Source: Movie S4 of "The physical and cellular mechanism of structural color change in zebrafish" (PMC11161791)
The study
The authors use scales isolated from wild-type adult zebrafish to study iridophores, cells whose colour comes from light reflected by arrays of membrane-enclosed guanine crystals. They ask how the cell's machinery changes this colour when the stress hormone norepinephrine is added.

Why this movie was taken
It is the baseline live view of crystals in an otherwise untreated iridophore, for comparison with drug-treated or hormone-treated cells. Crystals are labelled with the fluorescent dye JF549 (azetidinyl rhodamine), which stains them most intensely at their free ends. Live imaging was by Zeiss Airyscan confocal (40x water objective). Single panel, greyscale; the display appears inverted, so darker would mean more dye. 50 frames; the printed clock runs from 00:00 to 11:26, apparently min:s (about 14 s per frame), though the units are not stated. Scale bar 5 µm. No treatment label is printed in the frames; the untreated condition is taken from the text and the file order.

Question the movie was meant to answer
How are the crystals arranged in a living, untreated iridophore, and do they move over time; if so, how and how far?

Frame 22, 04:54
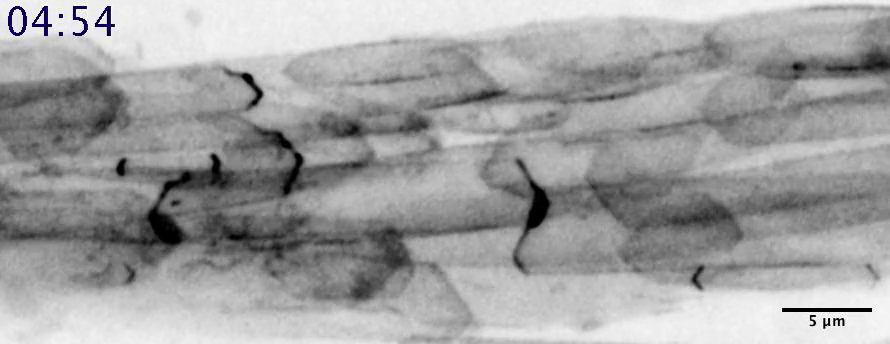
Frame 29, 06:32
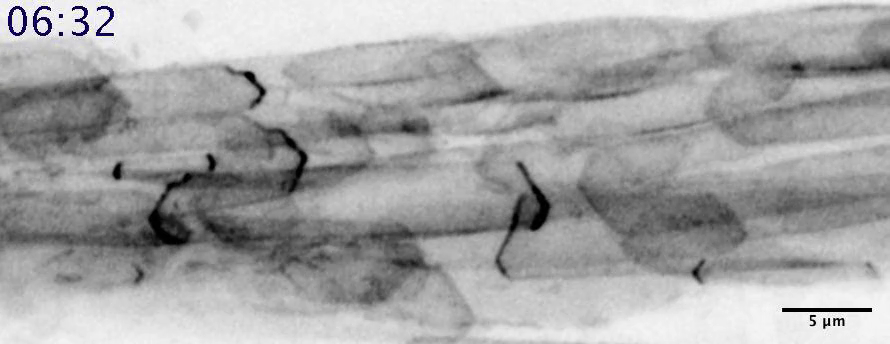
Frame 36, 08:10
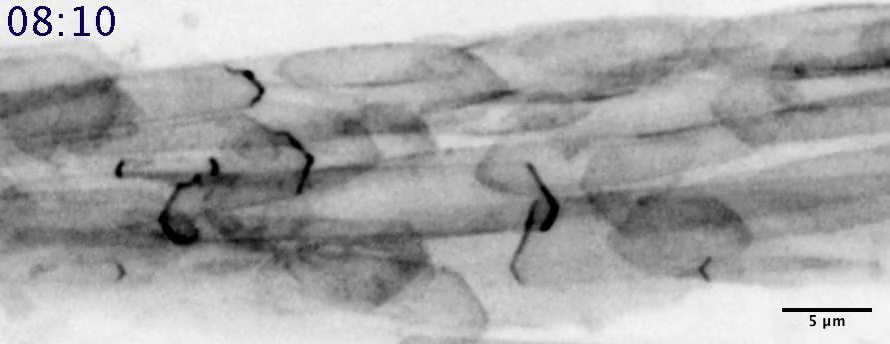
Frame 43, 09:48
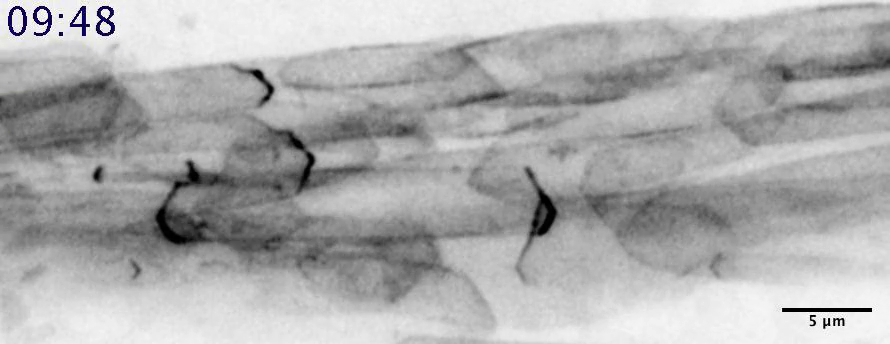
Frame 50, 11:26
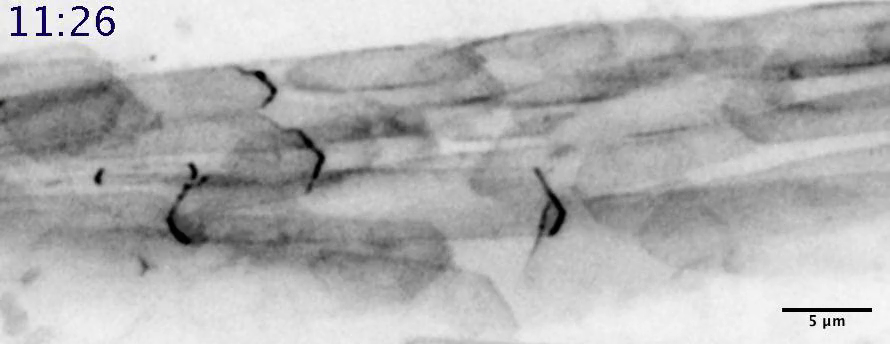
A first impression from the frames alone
Overlapping crystal ends stop when their tips meet, then reopen or travel together, as if a tether or end-stop links them. Frames: the lower plate slides until its tip lies on the bold tip (about 04:12-05:22). It stays there for about a minute without passing through, then backs away by 06:32-06:46. It approaches again late in the movie. From about 09:48 to 11:26 the two tips move the same way by about 0.5 µm with nearly constant separation. The pair therefore moves in opposition when overlap is ample and together when it is small. Inference: membrane contact, a linker between iridosome ends or a shared cytoskeletal attachment could limit how far neighbours separate and so preserve the shingled reflector. Coincidence is possible: this is one pair and two approaches, and the short plate does pass the angular chevron. The notes report the overlap changes and the grouped motion but do not connect co-movement to overlap.

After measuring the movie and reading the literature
Two crystal tips meet, part, without evident tether
In one living fish colour cell, the ends of one pair of overlapping crystals meet, part and later drift the same way, but they show no step-by-step coupling and their closest approach is no more than chance would give, so this movie gives no good evidence that they are tied together.

The tests that would decide this cannot be run here: many tip pairs, overlap in three dimensions, and mechanical pulling. The movie offers one cell, one clear pair and two approaches, and the only other live crystal movie, with microtubules removed, hardly moves.

Guanine crystals in the zebrafish scale iridophore lie like overlapping shingles along the cell. The first reader saw two opposed ends meet, hold, part and later travel together, and suggested a tether that preserves overlap. The positions are real. The left-facing tip slides right about 1.5 µm, fuses with the bold tip in frames 19-24, and jumps back at frames 26-27. In frames 42-50 both move right by about 0.6 µm at nearly constant spacing. But the bold tip hardly moves during the first approach, and the flattest early stop, frames 12-17, comes before contact.

A firm tether predicts coupled steps at small overlap. In 19 such steps the correlation is -0.05, whereas ends that appear to belong to one plate give 0.94 and 0.99. An injected coupling of 0.5 would usually be seen; 0.25 usually would not. An end-stop predicts an unusual floor. When the pair's own steps are shuffled between the same start and end, 74-83% of runs stay at least as far from crossing as the real pair (66-71% by the other measure), and 29-34% dwell as long near the minimum. The floor is therefore ordinary.

The late co-movement is less clear. Five of 14 other features also move right, and three keep as constant a spacing from the bold tip, but nine do not follow, and only one matches the lower tip. Only 8 of 91 comparable windows elsewhere are as constant. A shared attachment or local flow in that phase is thus possible, though the pair's steps then correlate only at 0.13.

Against my reading: neither of two approaches passes the bold tip, the reversal follows contact, and both approaches share an apex-to-line minimum of 32 px. A slack, one-sided stop remains possible.

The source reports back-and-forth motion, and Fig. 4A Kymo 3 appears to plot this pair without comment. The nearest other paper opened describes filaments linking iridosomes in stingray, from static electron microscopy. What is left as new is small: two negative tests on one pair. Independent shuttling with partial late co-drift is the best account; its cause was not tested here.

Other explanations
1. Slack tether or end-stop near zero overlap (finder's reading): about 8%. For: 0 of 2 approaches pass; reversal follows contact; equal apex minimum in both. Against: floor and dwell are no more than chance, no step coupling, stop before contact. Not excluded: weak coupling (0.25) would be missed, and a one-sided stop need not correlate steps.
2. Shared attachment of this pair to a moving bundle or flow, late phase only: about 17%. For: 9% window null; 5 of 14 features move alike, botL with step correlation 0.60 to the bold tip. Against: late step correlation of the pair is only 0.13 over frames 41-50; 9 of 14 do not follow; it does not explain the earlier contact.
3. Stage, focus or display artefact: about 3%. Some frame jitter is shared (late step correlation of bold tip with the background smudge 0.65, roundB 0.76), which would if anything raise pair correlation; their net late motion is opposite (-4 px).

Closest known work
Nearest, opened: PMC11161791 (source): same crystals, same oscillation, and a kymograph that appears to show this pair; no pair analysis. What is left as new: only the negative coupling and floor tests on this one pair.
PMC11266302 (opened at search passages): intermediate filaments link and space iridosomes in stingray, and it cites Rohrlich and Porter for filaments holding or moving crystals in lizard and teleosts. Same idea of a cytoskeletal link; static EM, no sliding or tip contact.
PMC12464799 (opened at search passages): zebrafish crystal growth; passages read have nothing on motion or linkage.
PMC9882315 and PMC8316374 (not opened, abstracts): organelle hitchhiking; a tether that lowers organelle motility. Searches 17, 18, 24-26 gave no hit on tip-to-tip stops of guanine crystals.

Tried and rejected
Earlier wording that unrelated crystals co-move 'just as faithfully' was too wide; the count is 3 of 14 relative to the bold tip and 1 of 14 relative to the lower tip. Threshold apex detection failed in 12 of 50 frames, which were left out (38 valid). Template gap and apex-to-line distance disagree late because the faint tip changes slope; both reported. The shuffle nulls keep start and end gaps fixed, so they test the floor only given those. The short plate's tip moves past the corner of the hook's arm in frames 40-49 without holding (velocity r -0.11 over frames 41-50), but lateral overlap is marginal, so this 1 pair is only suggestive. A possible tip pair at the hook base could not be assigned to plates. Whether 14 features are 14 separate plates is not established; smooth edges were tracked to whole pixels.

